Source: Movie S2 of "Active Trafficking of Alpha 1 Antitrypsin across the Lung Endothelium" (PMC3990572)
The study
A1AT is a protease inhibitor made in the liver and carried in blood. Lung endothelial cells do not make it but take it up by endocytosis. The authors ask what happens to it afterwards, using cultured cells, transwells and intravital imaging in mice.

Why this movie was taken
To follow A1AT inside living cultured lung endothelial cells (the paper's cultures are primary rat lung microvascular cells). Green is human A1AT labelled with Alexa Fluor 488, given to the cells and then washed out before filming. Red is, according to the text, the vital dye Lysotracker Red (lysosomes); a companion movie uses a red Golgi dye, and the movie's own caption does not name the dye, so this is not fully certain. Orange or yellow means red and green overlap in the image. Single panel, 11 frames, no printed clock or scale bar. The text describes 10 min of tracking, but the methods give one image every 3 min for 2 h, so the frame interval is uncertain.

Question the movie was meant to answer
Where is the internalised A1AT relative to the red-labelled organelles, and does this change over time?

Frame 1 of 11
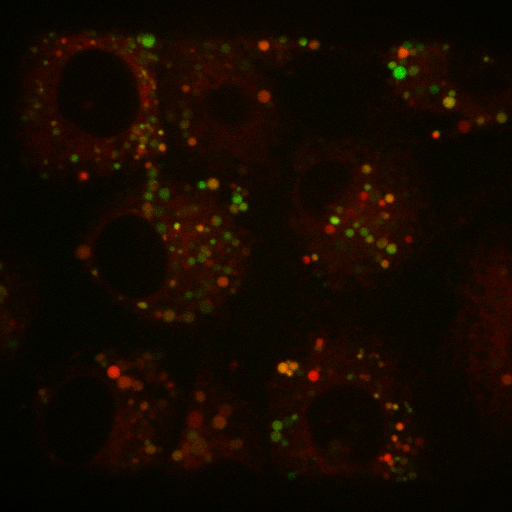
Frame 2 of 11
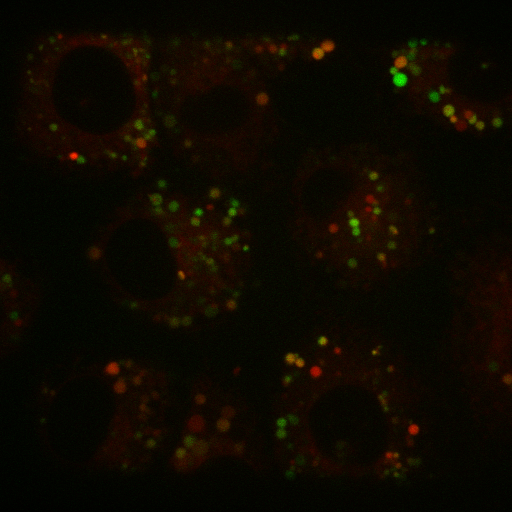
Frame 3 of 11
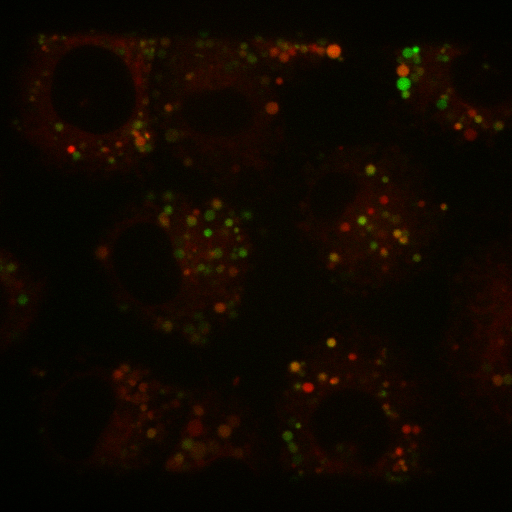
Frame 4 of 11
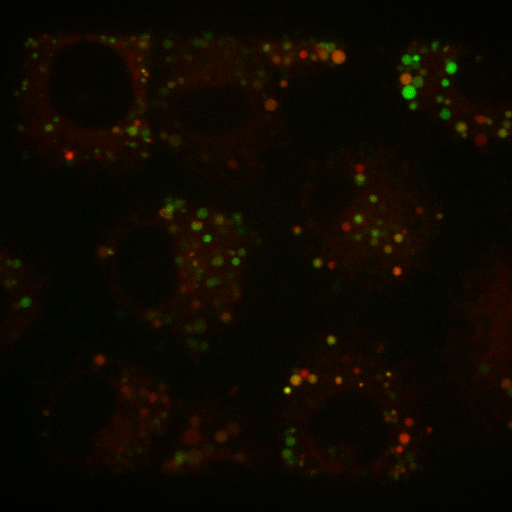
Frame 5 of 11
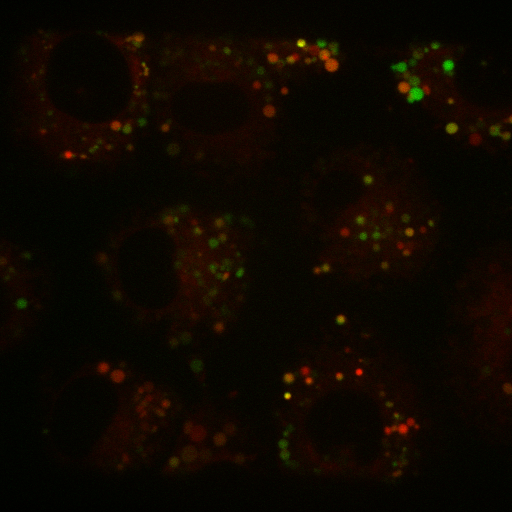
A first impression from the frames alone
A large, long-lived A1AT compartment stays dye-poor despite repeated contact with dye-rich bodies. The frames show this vesicle as A1AT-dominant from first to last, with about the same size. It touches a dye-rich neighbour (frames 3-5), mixed vesicles (8-10) and another dye-rich body (11). Late endosomes this large usually exchange content with lysosomes, so a dye-free state that survives several contacts needs explaining. Guesses: a fusion-incompetent storage or secretory compartment, a neutral storage lysosome, or a compartment whose acidification is blocked.

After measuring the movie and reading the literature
One protein-filled vesicle stays free of red dye
In one living lung vessel cell, one large vesicle full of swallowed protein stays free of a red dye through all 11 images while lying beside three dye-rich bodies, but the dye matches the paper's ceramide (a membrane fat) panel rather than its acid-sensing panel, so the vesicle's colour says nothing about its acidity.

Lung endothelial cells swallow the blood protein A1AT. The first reader noticed one large A1AT vesicle that stays free of red dye while touching dye-rich bodies, and guessed that it cannot fuse or is not acidic.

The observation holds for one vesicle in one cell. In 11 of 11 frames its red share is -0.02 to 0.05 and its core is less red than nearby cytoplasm; its radius stays at 6.2-7.0 px. It lies near an orange body in frames 3-5, touches a yellow one in frames 8-10 and a dim red one in frame 11, all in one optical plane. Only the yellow contact is followed by a later frame. Frames are separately stretched; within-frame scaling gives a rise of about 1% of the yellow neighbour's red, about the scatter.

The interpretation fails on the dye. The text assigns Movie S2 to Lysotracker, but this film's first frame is visibly Fig. 5B, labelled Bodipy TR ceramide, with this very vesicle in place. The other film is the Lysotracker field of Fig. 5A. Dye-poor here means ceramide-poor, and the film cannot speak to acidity. The match is by eye.

Nor is lasting colour special to this vesicle. I linked bodies between consecutive frames by position alone: across 180 links the median change in red share was 0.029, against 0.234 for random pairs, though 13% of links changed by more than 0.2. Four other hand-tracked neighbours kept their colour range; an olive one drifted, mostly through frame scaling. Between 4 and 11 of 85-108 bodies per frame are nearly dye-free.

Against a strict no-mixing reading, strongly unlike pairs are slightly rarer in contact (33 of 247 pair-frames, 13%) than among nearby separate bodies (16-22%), which blur could also cause. No automatic track reached five frames.

The likely cause, untested, is loading order: cells received ceramide dye first and A1AT afterwards, so A1AT vesicles lacking dye are expected. Contact, tethering and pore opening are known to be separate steps (PMC8186482), and unlike endocytic bodies are known to coexist (PMC5026700). Some red bodies may not be endosomes (PMC9764360).

Whether a ceramide-free A1AT class is a separate route through the cell is open. It would need known timing, z-stacks and markers. The most useful by-product is the mismatch between the movie labels in the text and the deposited pictures.

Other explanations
1. Neutral storage lysosome or blocked acidification. For: dye-negative terminal storage lysosomes exist (PMC5026700). Against as an inference: the red dye here is ceramide. Not excluded as a fact about this vesicle, simply untested. ~8% as cause of the colour.

2. Fusion-incompetent storage or secretory vesicle. For: ~1% change after the yellow contact. Against: one informative contact, no z, no exit seen; colour constancy is general, not special to it. ~12%.

3. Some dye-rich bodies are lipid droplets or other bodies that never mix with endosomes. For: pure red body is a filled disc; BODIPY ceramides can mark non-lysosomal vesicles. Against: orange and yellow bodies also hold A1AT. Compatible with the best explanation; ~25% for pure red bodies.

4. Display artefact hiding red. Against: red is below cytoplasm within the same frame, and the same measure reads 45-192 on the dye-rich tracked neighbours. <3%.

5. No true contact (different depth). For: no z, and gaps of ~1-2 px in frames 3-5. Against: sharp edge-to-edge packing in frames 8-11. ~30% for any one contact.

Rivals 3 and 5 can hold alongside the best explanation.

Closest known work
Nearest: PMC3990572 (opened; source), same field and vesicle in Fig. 5B. Left as new: only the 11-frame track of one dye-free vesicle and the frame-to-frame colour constancy.

PMC5026700 (opened by search terms): live cells contain acidic and non-acidic endocytic bodies that can sit close together. Same: unlike neighbours coexist. Differs: NRK, HeLa and MCF7 cells, pH and protease probes, no A1AT or ceramide.

PMC8186482 (opened by search terms): tethering and pore opening are separate steps before late endosomes and lysosomes mix. Same: contact need not mean exchange. Differs: HeLa, electron microscopy, knockouts.

PMC11498936 (opened by search terms): endosome-lysosome fusion takes 90-250 s. Differs: yolk sac cells with huge vesicles.

PMC9764360 (opened by search terms): BODIPY ceramides mark Golgi or non-lysosomal vesicles, depending on probe. Differs: HeLa, other probes, no cargo.

Searches found no tracked A1AT vesicle; the search sees titles and abstracts only.

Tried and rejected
Absolute intensity trends: rejected, frames and channels appear separately stretched.

Slow dye gain in the vesicle: positive slope, 0.003 per frame in p99 units, r=0.49 over 11 points; too small and noisy to claim or exclude.

Contact and colour: 33 of 247 contact pair-frames (13%) differ in red share by >0.4, against 16-22% of nearby non-touching pairs per frame. Repeated pairs count more than once. Unlike neighbours are thus somewhat rarer in contact than apart in this measure, which goes slightly against 'no mixing', though blur between close bodies would do the same.

Position-only tracking: 180 links, but no track of 5 frames or more under the strict rule, so it supports frame-to-frame constancy only. Its random control draws from the whole field and is generous, since bodies of one cell may be alike.

Lysotracker film: 11-14 of the 15 brightest green points per frame have red above local median, which does not support dye-free A1AT bodies there, but dense red puncta and bleed-through were not separated. In the other measure 2-6% of bodies have red share <0.2.

Computed figure match: figure file not reachable from the script; visual match only.

